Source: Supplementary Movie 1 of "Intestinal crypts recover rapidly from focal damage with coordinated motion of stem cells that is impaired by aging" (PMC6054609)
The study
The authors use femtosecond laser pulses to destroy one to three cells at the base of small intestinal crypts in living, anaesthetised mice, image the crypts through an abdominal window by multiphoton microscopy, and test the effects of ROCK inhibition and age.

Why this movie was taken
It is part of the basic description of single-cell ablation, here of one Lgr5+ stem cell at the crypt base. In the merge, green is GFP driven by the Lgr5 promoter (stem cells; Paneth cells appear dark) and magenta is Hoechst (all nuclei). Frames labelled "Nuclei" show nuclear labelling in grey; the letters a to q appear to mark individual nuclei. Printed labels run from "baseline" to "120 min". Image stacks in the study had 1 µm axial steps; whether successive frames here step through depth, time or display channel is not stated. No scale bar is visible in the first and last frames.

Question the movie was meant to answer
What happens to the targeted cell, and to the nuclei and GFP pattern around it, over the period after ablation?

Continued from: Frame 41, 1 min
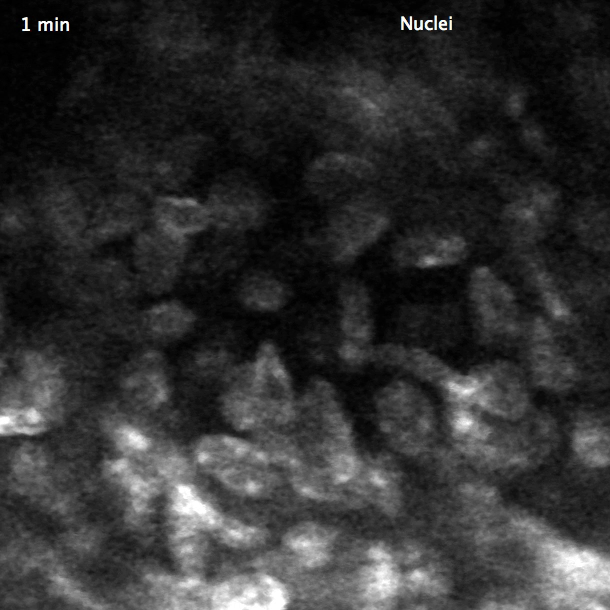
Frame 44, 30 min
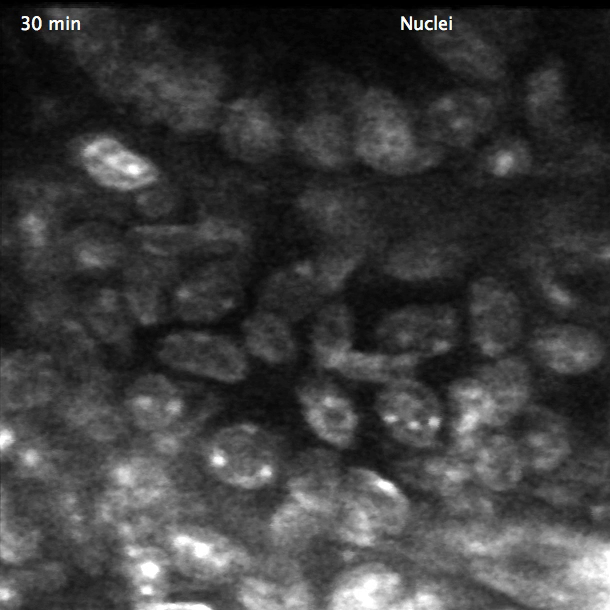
The crypt first confines the dying nucleus, then closes over its place with whole cells, because the neighbours' nuclei move as well as their cytoplasm. The pointed nucleus collapses into the condensed, two-lobed remnant by 10 minutes and shrinks by 15, while surrounding nuclei shift little. By 30 minutes it has left this plane. The ring-like nucleus, probably cell c's, advances about half its length toward the site. Slender nuclei across the wound shift the opposite way, while the Paneth nucleus on c's far side barely shifts sideways. Such opposed motion cannot be simple drift, and could come from actomyosin pulling or active crawling.

No nucleus occupies the centre at 30 minutes, and no mitotic figure appears, so the GFP rosette there is probably joined cytoplasm. The two GFP-poor nuclei beside the remnant vanish with it. They may have been displaced or shed together, but a stromal nucleus coming back into view shows that depth also changed.

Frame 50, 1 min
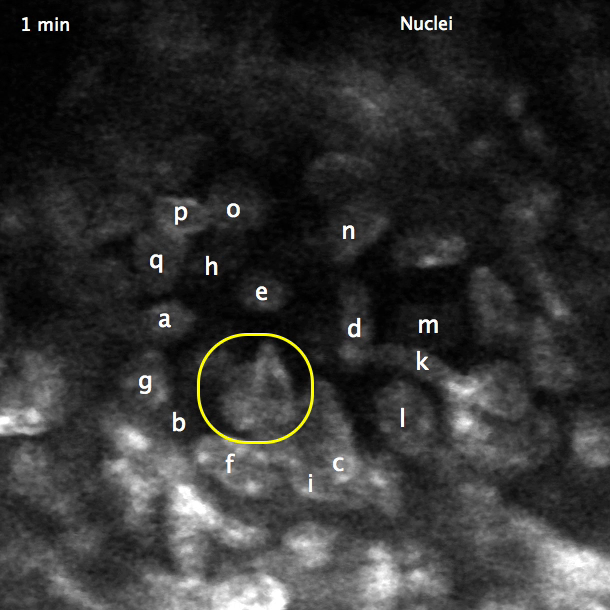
The crypt keeps tightening its closure after 30 minutes, because the surviving nuclei still draw together slowly. The nuclei of a and c, on opposite sides of the site, close about a quarter of their separation between 30 and 60 minutes, then hold nearly steady to 120; the probable Paneth nucleus f also ends nearer e. GFP shows cytoplasm meeting by 30 minutes, but the nuclei settle later. Such a slow phase suits continued contraction or relaxation of the repaired sheet, though modest depth change could add to it. No mitotic figure or condensed remnant appears.

The replay then returns to injury with nuclei lettered. The elongated side-arm nucleus is marked k, separate from d. At 1 minute the target's nucleus is still uncondensed. Nuclei e, a and g all shift slightly in one direction, which takes only e clearly farther from the site; distant o, p and q shift the same way and j has left the plane, so this is not recoil from the wound.

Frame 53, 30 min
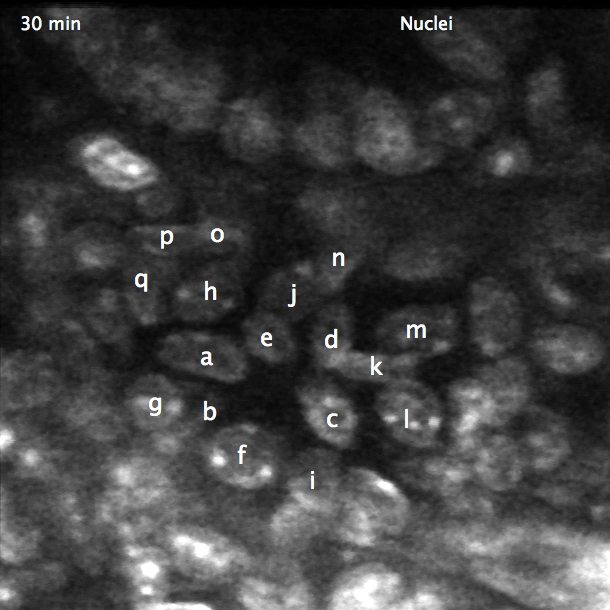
The crypt closes this wound as a connected sheet: from 15 to 30 minutes nuclei draw inward from every side, including cells beyond the front row. Nuclei a, e, d, c and k all advance, while h, j, n, q and g behind them follow; f and i shift slightly inward from the side facing the stroma, and l and m barely move. The area enclosed by nuclei a, e, d, c and f halves in these 15 minutes. That pattern is not drift. It suggests that junctions transmit pull outward, probably through actomyosin, though crawling leaders could also drag their followers.

Before this, the target's nucleus condenses by 10 minutes and shrinks by 15, while the ring of neighbours does not close and is, if anything, slightly wider than before injury. The authors' outline takes in two unlettered nuclei beside the remnant. Both show chromocentres at 10 minutes, but by 15 the one nearer a stains brighter and more evenly, a possible sign of injury. All three leave the plane by 30 minutes; the converging ring could have squeezed them out, but the stromal nucleus coming back into view means refocusing may contribute.

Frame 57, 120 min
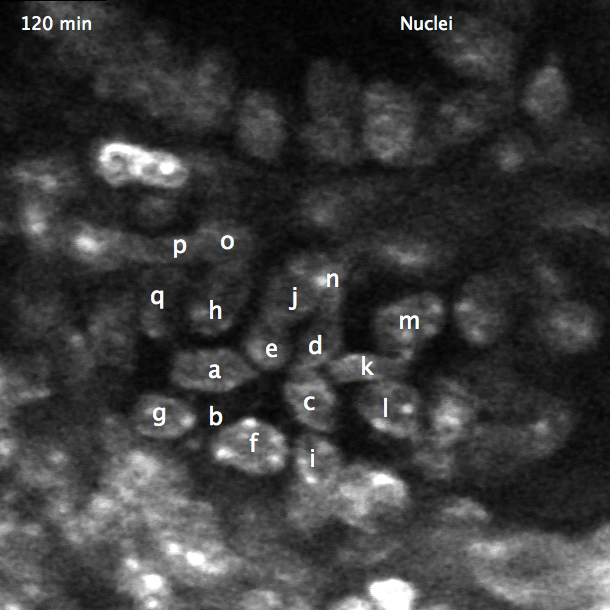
The crypt base keeps contracting around the wound after the GFP-positive cells have met, now from every side. The lettered nuclei shift toward a common centre: a, e, h and q from one side, c and l from the other, and f and i from the stroma-facing edge. Drift would carry them all one way.

The pull is front-loaded. The area enclosed by nuclei a, e, d, c and f, halved by 30 minutes, falls by about another third by 60 and then levels off; nuclei a and c lose about a quarter of their separation over the same half hour, then hold. Nuclei i and n creep inward until 120, and l, nearly still earlier, now follows c. Outer cells trailing the front row fit tension spreading through junctions, probably from actomyosin, though elastic relaxation could contribute. The a–c spacing is nearly unchanged at 60 and 75 minutes although the plane differs, so depth alone is an unlikely cause.

No mitotic figure or condensed remnant appears. By 120 minutes c sits against d and k, and a against e, consistent with survivors repacking rather than replacing the lost cell.

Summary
The crypt base is a sheet of slender Lgr5+ stem cells wedged between rounder Paneth cells, and it repaired the loss of one stem cell by rearranging the survivors. Within 1 minute the target lost more than half of its GFP, consistent with membrane rupture, while its nucleus stayed uncondensed. By 10 minutes a compact, two-lobed nuclear remnant lay in its place. It had shrunk to roughly a third by 15 minutes and left the imaged plane by 30.

The neighbours did not close in before 15 minutes. Between 15 and 30 minutes stem cells a, c, d and e came together as a GFP-bright rosette, the area enclosed by the nearest nuclei halved, and cells behind them moved the same way. That area fell by about another third by 60 minutes and then levelled off, while i and n crept inward until 120. No gap reopened and I saw no mitotic figure. Junctions coupled to ROCK-driven actomyosin probably pulled the sheet closed, but neither is labelled, and crawling remains possible; in cultured epithelia both act together around a laser-killed cell (PMC7810754).

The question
The movie answers this partly. The target's fate is clear up to 15 minutes: GFP loss in the 1-minute merge, nuclear condensation at 10 and shrinkage at 15. The remnant's exit is not shown; at 30 minutes it could have been extruded, degraded or moved out of plane.

The neighbours' response is clearer. The merge and lettered-nuclei frames from 15 to 120 minutes show survivors converging from opposing sides, including probable Paneth nuclei such as f, which drift cannot explain. GFP-positive cells then occupy most of the site, and the two dark Paneth profiles that flanked the target are filled with GFP. Depth changes make exact distances uncertain, and the 60-minute dimming was probably optical. Stable repair is shown only to 120 minutes.

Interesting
First, convergence waits about 15 minutes, until the remnant has shrunk, and the ring of neighbours is if anything slightly wider in between. The dying cell may prop the site open or swell, or neighbours may need time to assemble actomyosin. I am fairly sure of the lag, unsure of its cause and of the widening, because depth differs. Imaging myosin and membranes each minute, with the remnant labelled, would test this.

Second, two nuclei lie beside the remnant in the Paneth territories that flanked the target, inside the authors' outline. Both show chromocentres at 10 minutes; by 15 the one nearer a stains brighter and more evenly, and both leave the plane with the remnant by 30. Flanking Paneth cells may have been injured, displaced or shed during closure. My confidence is low, because depth changes too, and neither nucleus was in the baseline plane. Full stacks with photoconverted neighbours and a death reporter would follow them.

Third, a bright stromal cell with signal in the GFP channel sits beside the crypt at baseline, is missing at 1 minute and back by 30, and a longer, two-lobed nucleus lies nearby at 120. It could be a moving, autofluorescent immune cell responding to damage, but may be different cells or the same cell at different depths. My confidence is low; a leukocyte reporter and unablated control crypts would test it.

